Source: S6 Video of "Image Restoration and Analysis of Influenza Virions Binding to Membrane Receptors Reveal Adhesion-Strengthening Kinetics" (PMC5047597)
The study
The authors film single X31 (H3N2) influenza virions on glass-supported lipid bilayers containing different sialic acid glycolipids, to measure binding and unbinding. They also develop STAWASP, an image restoration method that averages pixels over time in segments to reduce shot noise while keeping dim particles.

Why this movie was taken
It is the STAWASP-restored recording for bilayers with 1 mol % of the glycolipid GD1a (99% POPC); no cells are present. Virions carry the membrane dye R18 and appear as white spots on a dark background. TIRF illumination shows only those within about 100 nm of the glass surface. Flow is stopped; recording starts about 60 s after virus loading, at 25°C. Images were taken 1 s apart (100 ms exposure); the 300 frames probably cover the first 300 s, as stated for the unrestored movies. Single panel, about 82 µm wide; no clock or scale bar. Short-lived bright pixels can be restoration artefacts; illumination is uneven.

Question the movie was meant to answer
How do virions behave at a GD1a bilayer over time, in number, arrival, departure and movement?

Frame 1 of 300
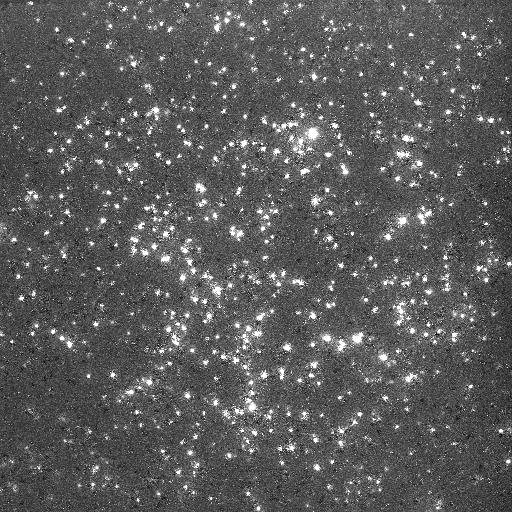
Influenza virions have already gathered at the GD1a membrane, with several hundred R18-labelled particles lying within about 100 nm of the glass roughly a minute after loading. Each X31 virion carries hemagglutinin trimers that grip sialic acid, and GD1a, one lipid in a hundred here, offers two sialic acids per headgroup. From other work, a single hemagglutinin–sialic acid bond is weak (about 0.3-3 mM; PMC6107293), so a virion stays attached by holding many at once. Because the glycolipids diffuse in a fluid bilayer, they can collect beneath it, and a bound particle may also drift. Viral neuraminidase, which cleaves sialic acid, can work against this attachment. With no cell to take virions up, the movie can follow how they arrive, hold, move and leave.

The virions are denser across the middle of the field than toward its edges. Within that gradient, patches and short chains are about as common as random placement would give, so they need not be clumps. An elongated patch right of centre is almost empty where about six virions would be expected, perhaps a local difference in bilayer or receptor. The largest, brightest spots are probably aggregates, although dye load and distance from the glass also affect brightness. One frame cannot separate firmly bound virions from brief visitors, so attachment strength and mobility remain open.

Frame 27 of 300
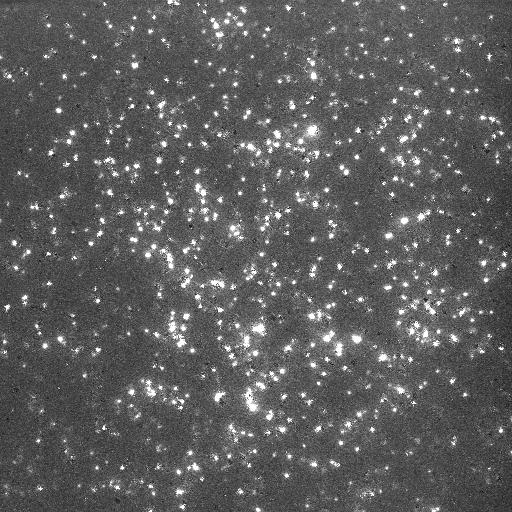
The virion population is being reshuffled along the GD1a membrane while its number edges up by roughly 5-10%, so arrivals already slightly outweigh departures over these 26 s. Many small virions have new positions and neighbours. The chain below the centre loosens and regroups into a compact curved cluster, so at least that chain is not a rigid clump. The gradual regrouping suggests lateral movement, probably because hemagglutinin-bound GD1a can diffuse with the virion or bonds exchange beneath it. Some spots could instead be virions that left and others that landed nearby, since individuals cannot be followed securely in these crowded patches.

A subset holds still, including the brightest particle and the bright row of three right of the cluster. These may be aggregates held by more bonds, or virions caught on bilayer defects. Sparse regions largely stay sparse, among them the elongated patch right of centre; slow movement alone would preserve such patches for a while, so this need not mean a lasting difference in the membrane. The fading of fine speckle after the first frame is probably restoration, not unbinding.

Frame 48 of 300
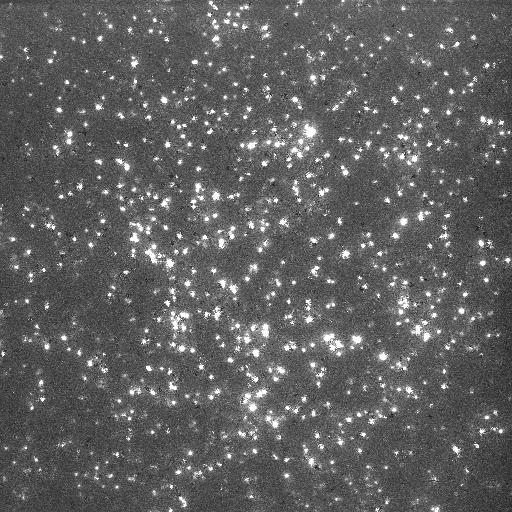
Virions keep rearranging on the GD1a membrane in small steps while more accumulate, bringing their number about 10% above the start. At frame 29 a virion appears within one second at lower left, more than 1.5 µm from any other visible particle, and then holds its place; that fits landing from solution rather than creeping in. The curved cluster below the centre, compact at frame 27, opens into separate spots, and a bright patch just above it breaks into smaller ones. Groups therefore form and come apart within tens of seconds, as expected of neighbours that pass one another rather than glued clumps. A bright particle between these groups shifts about 1 µm in roughly 10 s and then largely stops, suggesting that its mobility changes, probably as bonds to GD1a break and re-form or as it meets an obstacle.

The brightest virion or aggregate stays put, as do several other bright ones, including all of the row of three. The row's end particle nearest the centre keeps its place while a mobile virion comes up against it, which shifts the combined spot without moving its held member. Many dim virions cannot be matched between frames, so hops, drift and exchange with solution remain hard to separate in the crowded zone.

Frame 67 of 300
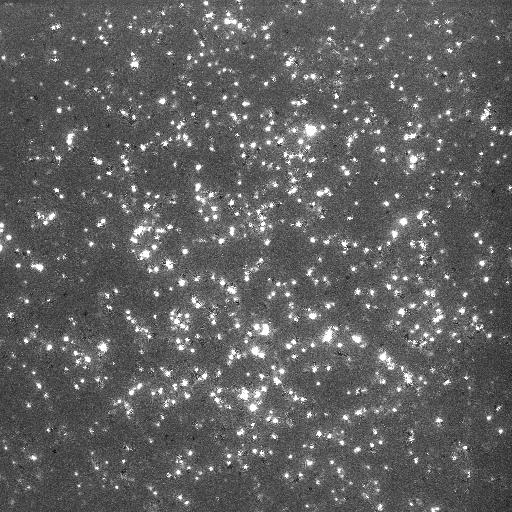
Virions are still arriving on the GD1a membrane, and a conspicuous one lands at left: nothing is there at frame 65, and at frame 66 a very bright particle, probably an aggregate, sits at full strength and stays. A dimmer virion lands the same way toward the lower right at frame 52 and also holds. Binding that lasts from the first second suggests that enough hemagglutinin–GD1a bonds form quickly. Virion number is now about 16% above the start, so such landings outpace losses.

Meanwhile the bound population spreads and regroups. The diagonal chain left of centre becomes a loop about 5 µm across, mostly after frame 57, while bright members along its lower edge stay put. The compact patch below it loosens into separate spots, and left of the smaller loop a tight group strings out into a line within about 6 s. Over 30 s only about a quarter of virions keep their place within about 0.3 µm. The lack of a common direction argues against stage drift or residual flow. Mobile ones are probably held by fewer or faster-exchanging bonds. Loops and empty patches can arise by chance in so crowded a field, so they are weak evidence for bilayer defects or neuraminidase trimming.

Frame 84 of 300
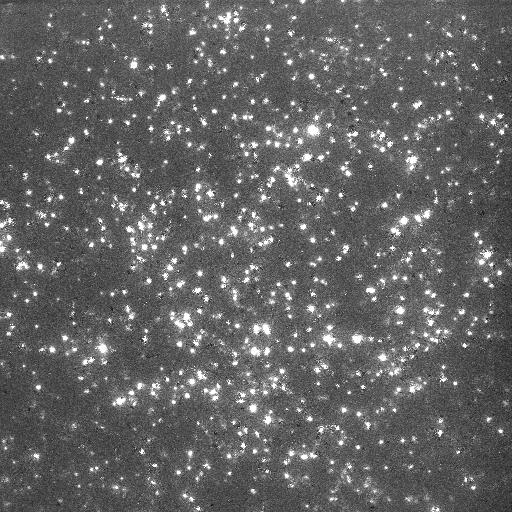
Virions keep landing on the GD1a membrane and exchanging neighbours there. At far right a bright particle, absent at frame 83, appears at frame 84 beside one already held in place, so landing explains it better than slow creep. The bright particle that landed at left at frame 66 has stayed where it came down. Virion number is now about 20% above the start.

Individual groupings last for different times. The small ring below the larger loop tightens within about 3 s into a compact cluster that persists through this interval. To its upper right, an arc straightens into a dense line by about frame 78, then scatters by frame 84. The larger loop keeps its outline until about then, before its lower-left edge breaks up and virions crowd its interior, so the bright members I described as fixed along that edge are not all permanently held. Filling of the loop's interior argues against a lasting bilayer defect or fully receptor-free patch there; virions probably crept in while swapping hemagglutinin–GD1a bonds, though some may have landed. The brightest particle and the bright pair below centre hold their positions, perhaps as aggregates with many bonds or particles caught on defects.

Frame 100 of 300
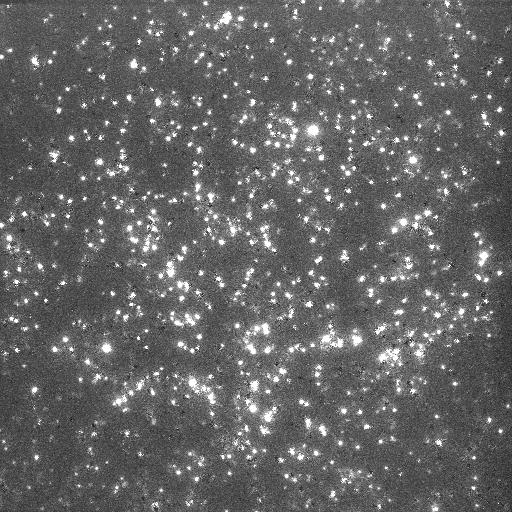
Virions continue to gather and disperse on the GD1a membrane, with their number level over these 16 s but still about 20% above the start, so arrival has so far outweighed release. At lower right, virions crowd around an already bright particle by about frame 92 and remain as a patch to frame 100. Meanwhile, the cluster that tightened around frame 84 opens into an arc, and a bright group near the centre, below the brightest particle, separates into smaller spots. Even compact groups are thus reversible here, which favours weakly held or merely passing neighbours over a permanently fused mass.

The brightest particle does not move while neighbours beside it form a small ring, as expected if many bonds or a defect restrain it among mobile virions. The bright particle that landed at left at frame 66 now shifts by about 0.7 µm, probably by exchanging hemagglutinin–GD1a bonds, so brightness does not guarantee immobility. The bright pair below centre keeps its positions, but its left member looks weaker as others form an arc beside it; loss of a close neighbour, dye loss or restoration could each explain that dimming.

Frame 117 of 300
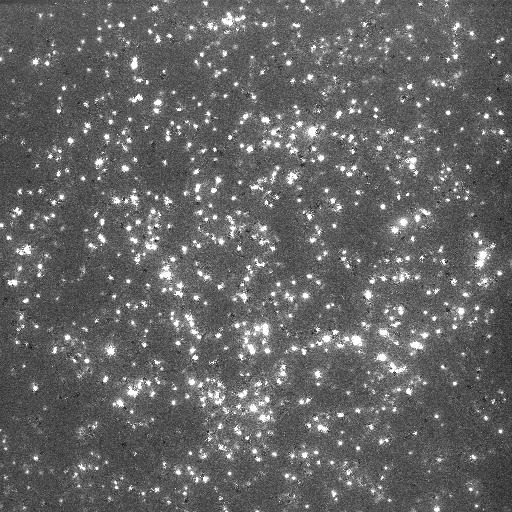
Virions remain bound yet mobile on the GD1a membrane, and more keep accumulating: their number rises about 4% over this interval, to roughly 25% above the start. The patch that gathered at lower right near frame 92 stays compact to about frame 103, then strings out into a line by frame 109, so it lasted only some 10-15 s. The small ring beside the brightest particle disperses, while the arc below centre becomes a compact, box-shaped ring whose upper-right and lower-right corners were already held in place before it formed. To its right, a bright group thins into a chain but its bright end particle stays put, consistent with mobile virions moving past a firmly held one.

The bright particle that landed at left creeps roughly 0.7 µm over 17 s instead of making one jump. A free virion would diffuse several micrometres in a second and leave the evanescent layer within milliseconds. This slow movement therefore points to a virion, or small aggregate, still attached, probably dragging GD1a along or exchanging bonds one by one. The crowded groups remain ambiguous, since landing and departure could also redraw them.

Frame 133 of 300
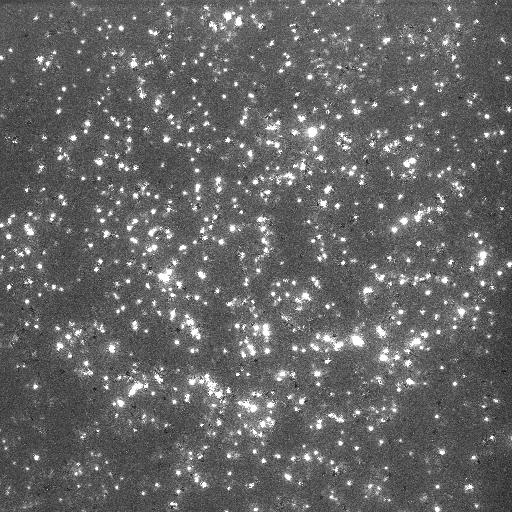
Virions still trade neighbours on the GD1a membrane while their number creeps up by 1-2%, to roughly 28% above the start. Local groups differ in how long they last. The box-shaped ring below centre keeps its outline for all 16 s because its corner members barely move, so it is a set of separately held virions more than a cohesive group. Below and to its left, another tight ring opens by about frame 125 into a slanting band, while a loose chain above that band draws together by frame 128. Near the centre, scattered virions string out into a line by frame 133, along one side of the oval patch right of centre, which is still nearly empty.

At right, two bright particles hold still while dimmer neighbours extend into a line beside them. The brightest particle also remains fixed. About a third of virions now keep their place over 30 s, against a quarter early on, so restraint is growing. More hemagglutinin–GD1a bonds per virion or trapping at bilayer defects could explain it. Widespread receptor loss to neuraminidase would instead be expected to loosen virions, and no net release is visible.

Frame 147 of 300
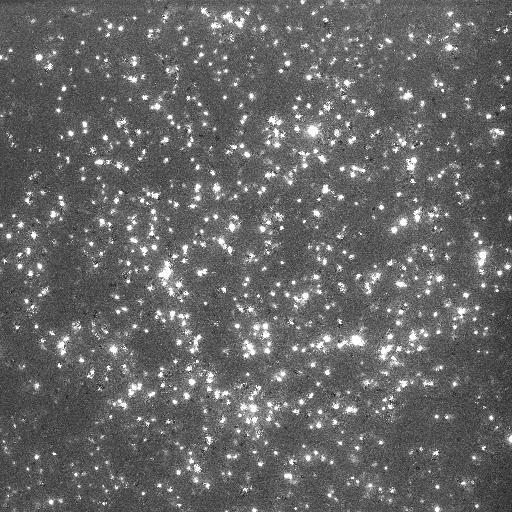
Virions on the GD1a membrane keep changing neighbours while a restrained subset holds its ground, and their number is now about 30% above the start. The slanting band below and left of the box-shaped ring starts to break up by about frame 138 and lies scattered by frame 147. Near the centre, the vertical line loosens by about frame 140, and the line of dim virions at right also disperses, yet the two bright particles above it stay fixed.

The box-shaped ring has now lasted about 30 s. Its upper bright members sit roughly 1.5 µm apart, many times the width of a typical X31 virion (about 0.1 µm), so direct virion-virion adhesion is unlikely to hold it together. Each member is probably restrained separately, by many hemagglutinin–GD1a bonds or a local defect.

At the lower right edge, a bright particle comes into view gradually between about frames 131 and 138. Landing particles appear at full strength within a second, so this one almost certainly crept in across the field's edge while already bound, perhaps as an aggregate.

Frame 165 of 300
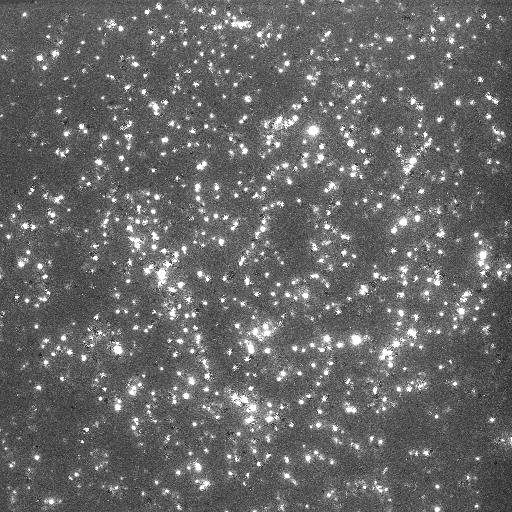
Virions hold on to the GD1a membrane at a level density over these 18 s, about 30% above the start, while single arrivals continue: at far right, in the upper part of the field, a virion appears between frames 159 and 160 and then stays close by.

The box-shaped ring below centre keeps its outline until about frame 159, some 40 s in all, and then blurs into an irregular patch. Its corner members shift by no more than about half a micrometre, so they are still restrained; mobile virions crowding between them change the outline. This fits members held separately, each by its own hemagglutinin–GD1a bonds, with others passing through.

The oval patch just right of centre is outlined clearly as virions line up along its left side by frame 165. It has not just cleared: it has been nearly empty since the first frame, about one virion where seven would be expected. Receptor trimming by neuraminidase during the recording therefore cannot have opened it, though a difference present earlier could. The brightest particle and the row right of the ring barely move. The particle that crept in at the lower right edge now blurs, as expected if it is starting to move.

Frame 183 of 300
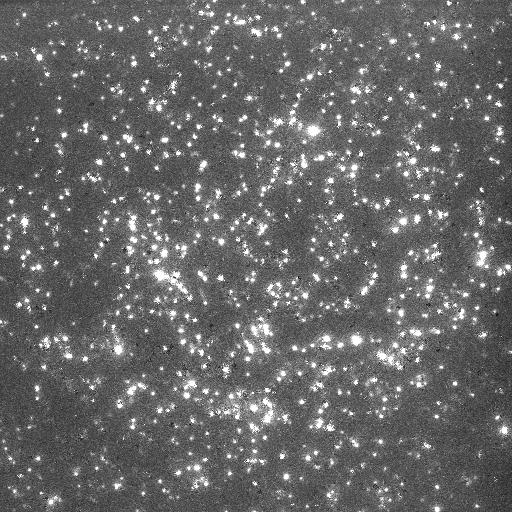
Virions remain attached but mobile on the GD1a membrane, and their number edges up again by 3-4%, to about a third above the start. The oval patch right of centre, sparse since the beginning, keeps a virion-poor core, but virions encroach on its lower part and those on its left side bow outward into an arc. It is therefore open to bound virions, and slow movement may be enough to explain why it has filled so late.

That slowness can be gauged at the lower right edge, where the particle that crept in moves inward by about 1.9 µm in 18 s and looks compact and bright again. Its blurring at frame 165 was movement, not departure.

Right of the brightest particle, a slanting row tightens by about frame 168, then loosens from frame 174 into a scattered group around one bright member that hardly moves. The dense patch left of the brightest particle thins and disperses, while that particle stays fixed. Neighbours thus separate even around firmly held particles, probably because each virion exchanges its own hemagglutinin–GD1a bonds.

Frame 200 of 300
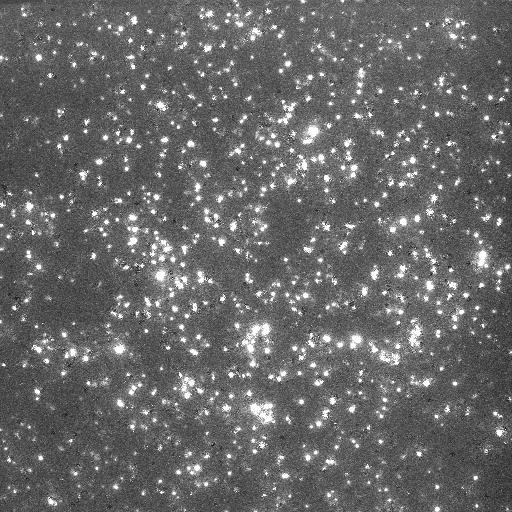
Virions stay attached to the GD1a membrane at roughly steady density over this interval, about 35% above the start, with gathering and dispersal running side by side. Near the bottom of the crowded central zone, a loose band draws in from about frame 189 into a compact patch by frame 194, which lasts to frame 200. Just above it, the irregular patch where the box-shaped ring had been opens into an arch. Its bright corner members have kept their places throughout, so the changing outline comes from mobile virions passing among separately held ones.

The oval patch right of centre is filling. It now holds about three virions on average where it held one or fewer, still less than half of what its surroundings would predict, and a small virion sits still at its upper edge. Gradual entry argues against a receptor-free area that neuraminidase keeps bare; a patch left empty early and crossed only slowly would look the same.

The brightest particle stays fixed while a neighbour appears against its lower-left side by about frame 194, either creeping in or landing. The particle that crept in at lower right moves only about 0.8 µm, still apparently bound.

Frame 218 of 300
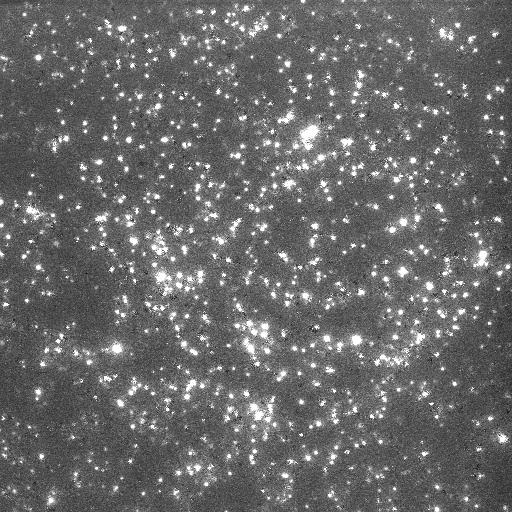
Virions remain bound and mobile on the GD1a membrane, with only a 1-2% rise in number over this interval, so accumulation is slowing. Right of the oval patch, a compact group persists to about frame 206, then scatters by frame 212. The patch near the bottom of the crowded zone and the arch above it also open into separate spots.

Farther right, below the bright row of three, an elongated bright spot blurs near frame 209 and draws together into one compact spot by about frame 212, which then holds still. A virion had already kept that place for tens of seconds, so a mobile one settling against a held one is the likelier explanation; direct evidence for extra hemagglutinin–GD1a bonds is lacking. The row of three stays fixed, while virions crowd against the brightest particle by frame 212.

The oval patch now holds about four virions, a little over half of what its surroundings predict, so bound virions keep entering it and receptor must be available there. Sparse membrane to its right follows simply from the group's dispersal. The particle that crept in at lower right moves about 1 µm, again consistent with slow, bound motion.

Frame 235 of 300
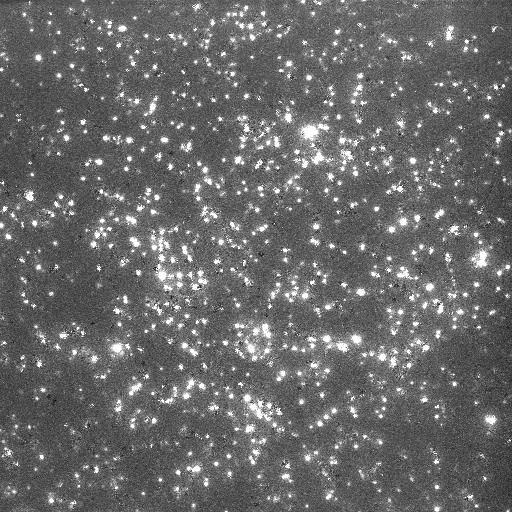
Virions remain attached at nearly steady density, and the particle that crept in at lower right shows what can stop a moving one. It travels about 3.4 µm, and by frames 230-236 it runs up against a smaller virion that has held its place there for about 100 s; the two become one bright spot that stays. Its halt therefore coincides with meeting a restrained neighbour. Contact with that virion, or the same membrane site holding both, explains the halt more directly than extra hemagglutinin–GD1a bonds alone.

The compact spot below the right-hand row of three does the reverse: from about frame 225 it resolves into two or three smaller spots, one still in the old place. It was several virions overlapping, and only some moved off.

Below centre, mobile virions draw a ring about 5 µm across by frame 235. Its corners include the same held virions that marked the box-shaped ring, so a few fixed members suffice to make a ring recur there. The brightest particle stays fixed while neighbours gather below it. The oval patch is still thinner than its surroundings but holds about four virions, so receptor is not absent there.

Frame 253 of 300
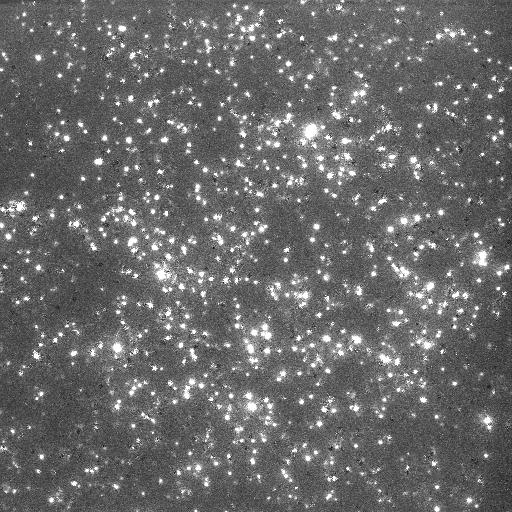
Virions are still bound at roughly steady density, and the mobile ones now peel away from restrained ones. The ring below centre keeps its outline to about frame 241, then loses members, leaving bright particles at its upper right and lower left almost in place. A few well-held particles with mobile ones passing between them thus account for a ring there, without any special slowing of the others.

Left of centre, a bright particle likewise stays while the dense group to its right thins and scatters from about frame 244. Below the brightest particle, the gathered neighbours also disperse, yet it does not move.

The particle that crept in at lower right drifts only about 0.5 µm and stays with the smaller virion it reached near frame 232, so the pair is restrained together. At far left, virions draw into a compact patch by about frame 247, so gathering continues. The oval patch right of centre still holds only about half as many virions as its surroundings would predict. That leaves room for a local membrane difference, but partial filling and slow movement would give the same picture.

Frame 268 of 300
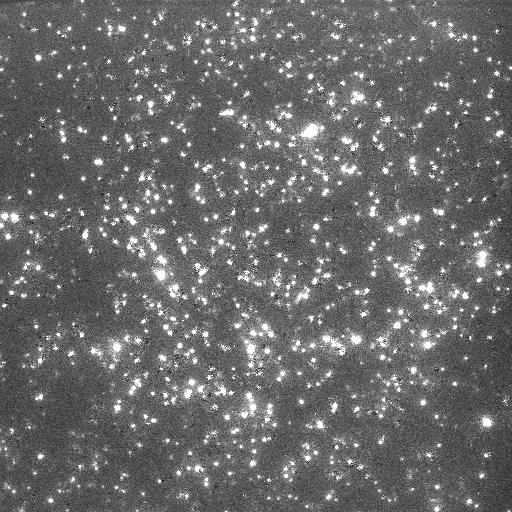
Virions stay attached at roughly steady density and again rearrange around well-held particles. Left of centre, small virions draw into a slanting line about 11 µm long by about frame 263, running through the bright particle that had kept its place while neighbours scattered. It still does not move, so the line probably reflects mobile virions passing beside it as their hemagglutinin-GD1a bonds exchange. A chance alignment is a real possibility, because virions across the field are spaced no differently from random placement.

Below centre, virions briefly redraw a compact ring around frame 258, then its right side loosens by frame 268 while the bright lower-left member stays. This supports a few restrained particles anchoring a changing group. The far-left patch resolves into two bright spots about 2 µm away, by movement or replacement.

The particle that crept in at lower right remains nearly still against the virion it reached, now for over 35 s. The oval patch is still thinly occupied, with about three virions where nearly eight would be expected, and small ones encroach from below, so its boundary is not fixed.

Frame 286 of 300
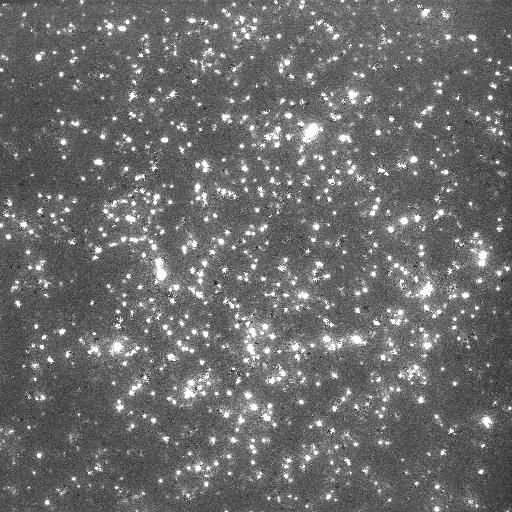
Virions remain bound at nearly steady density, still regrouping around well-held particles. Left of centre, the slanting line breaks up: its upper members spread into an open loop with a short row below it, while the bright particle it ran through stays put with a neighbour pressed close. Its brief alignment therefore fits passing mobile virions or chance better than a lasting track in the membrane. Farther down, small virions draw into a compact patch around another bright, nearly fixed particle by about frame 283, while a bright group to its right loosens into separate spots.

The two bright spots at far left fade by about frame 277, leaving a scatter of dimmer virions. Separation of overlapping neighbours is likely, but release into solution would look similar.

The particle that crept in at lower right has now rested for over 50 s against the virion it met, so the two are durably held together or at the same site. The oval patch holds about four virions, roughly half its expected share, so it is neither empty nor fully filled.

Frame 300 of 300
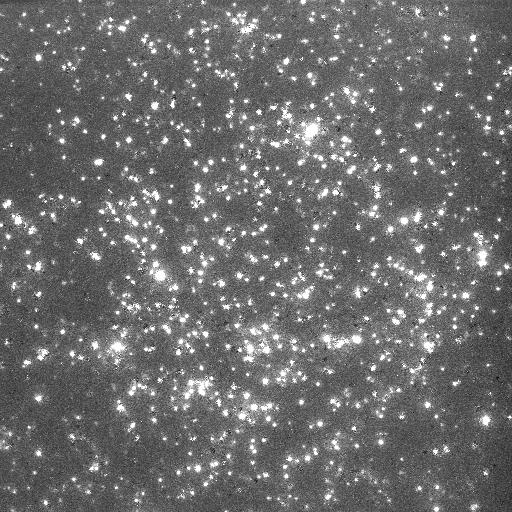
Virions end the recording still bound to the GD1a membrane, about 35-40% more numerous than at the start, with no net release by neuraminidase. The bright particle left of centre keeps its place while its pressed-close neighbour separates from it by about frame 293, and the open loop above scatters into a loose band. At right, a bright group strings out into a curved chain by about frame 298. The patch below left of centre also spreads, and the bright particle within it is no longer distinct, so I overstated how firmly it was held.

At far left, bright spots re-form among the dimmer virions, which makes regrouping more plausible than wholesale release there, though landing could look similar. The brightest particle stays fixed, as does the lower-right particle beside the virion it met near frame 232. The oval patch right of centre now holds about five virions, over half its expected share.

Overall, most virions slide on exchanging hemagglutinin-GD1a bonds, but late in the recording about 40% keep their place for 30 s, against about a quarter early on. The restrained population has roughly doubled while the mobile one stayed about constant, so the net gain is in virions that hold still.

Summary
X31 virions hold the GD1a membrane through many weak hemagglutinin–sialic acid bonds, which can exchange individually while others keep the particle attached. GD1a can also diffuse in the bilayer, so attachment allows slow sliding. Neuraminidase could trim the receptor, but its action is not directly visible.

Several hundred virions were already at the membrane at frame 1, about 60 s after loading. More kept accumulating: detected virions rose about 10% by frame 48, 20% by frame 84 and 35% by frame 200, then nearly levelled off. Most slid slowly, with no shared direction, while clusters, arcs and rings formed and dispersed, often within 10-20 s. The share that kept its place over 30 s grew from about a quarter to about 40%, so nearly all the net gain was in virions that held still.

Single events stand out. Bright particles landed at left (frame 66) and far right (frame 84). Another crept in across the lower right edge (frames 131-138), moved several micrometres and stopped when it met a held virion (frames 230-236). An oval patch right of centre was nearly empty from the start and partly filled after about frame 180. The brightest particle stayed in place throughout.

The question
Largely answered, except for departure. Number: a net rise of 35-40% over 300 s, steepest in the first 70 s. The unrestored film of the same recording shows it too, and fixed spots did not brighten. The study's aGM1 film, without sialic acid, shows almost no virions, so binding depends on sialic acid.

Movement: about 40% of detections fit a static population over 10-20 s; the rest spread as expected for roughly 0.02-0.05 µm²/s, about a hundredfold slower than a free virion. This estimate pools virions of unlike mobility and comes from the unrestored film. On GM3 nearly all virions stay put, so the mobility is not common to all sialylated bilayers.

Arrival: clear landings occur in open membrane (frames 29, 52, 66, 84 and 160). Departure is poorly resolved. Counting isolated tracks lasting at least 40 s, about 27 began and 3 ended abruptly in open membrane, so losses look rarer than gains, but short visits and crowded areas escape this count. Residence times cannot be read.

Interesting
1. Virions become more restrained with time. On other bilayers, loss of receptor turned bound SV40 from immobile to mobile before release (PMC8421089); the trend here is the opposite, which argues against widespread receptor loss. Virions may gain bonds, or be trapped at defects as they accumulate. Confidence is high in the trend, low in the cause. Tracking with and without a neuraminidase inhibitor, at several GD1a densities, with the bilayer imaged, would help.

2. The oval patch was the emptiest place of its size in the central field until frame 165 (about one virion where seven were expected), then filled to about half. It was there at frame 1, so trimming during the movie did not make it. An early bilayer or delivery difference, slowly crossed, is likelier. Confidence is high in the history, low in the cause. Labelled GD1a, a sialic acid-binding lectin and FRAP would test it.

3. Groups look striking but are no more frequent than chance: virion spacing at 1-6 µm matches random placement on the broad density. The ring that recurs below centre (frames 117-159, 235 and 258) is drawn around a few virions that never leave. Confidence is fairly high. One case remains suggestive, the moving particle that stopped on meeting a held one; many such encounters, tracked every frame, would show whether held virions or their sites capture movers.

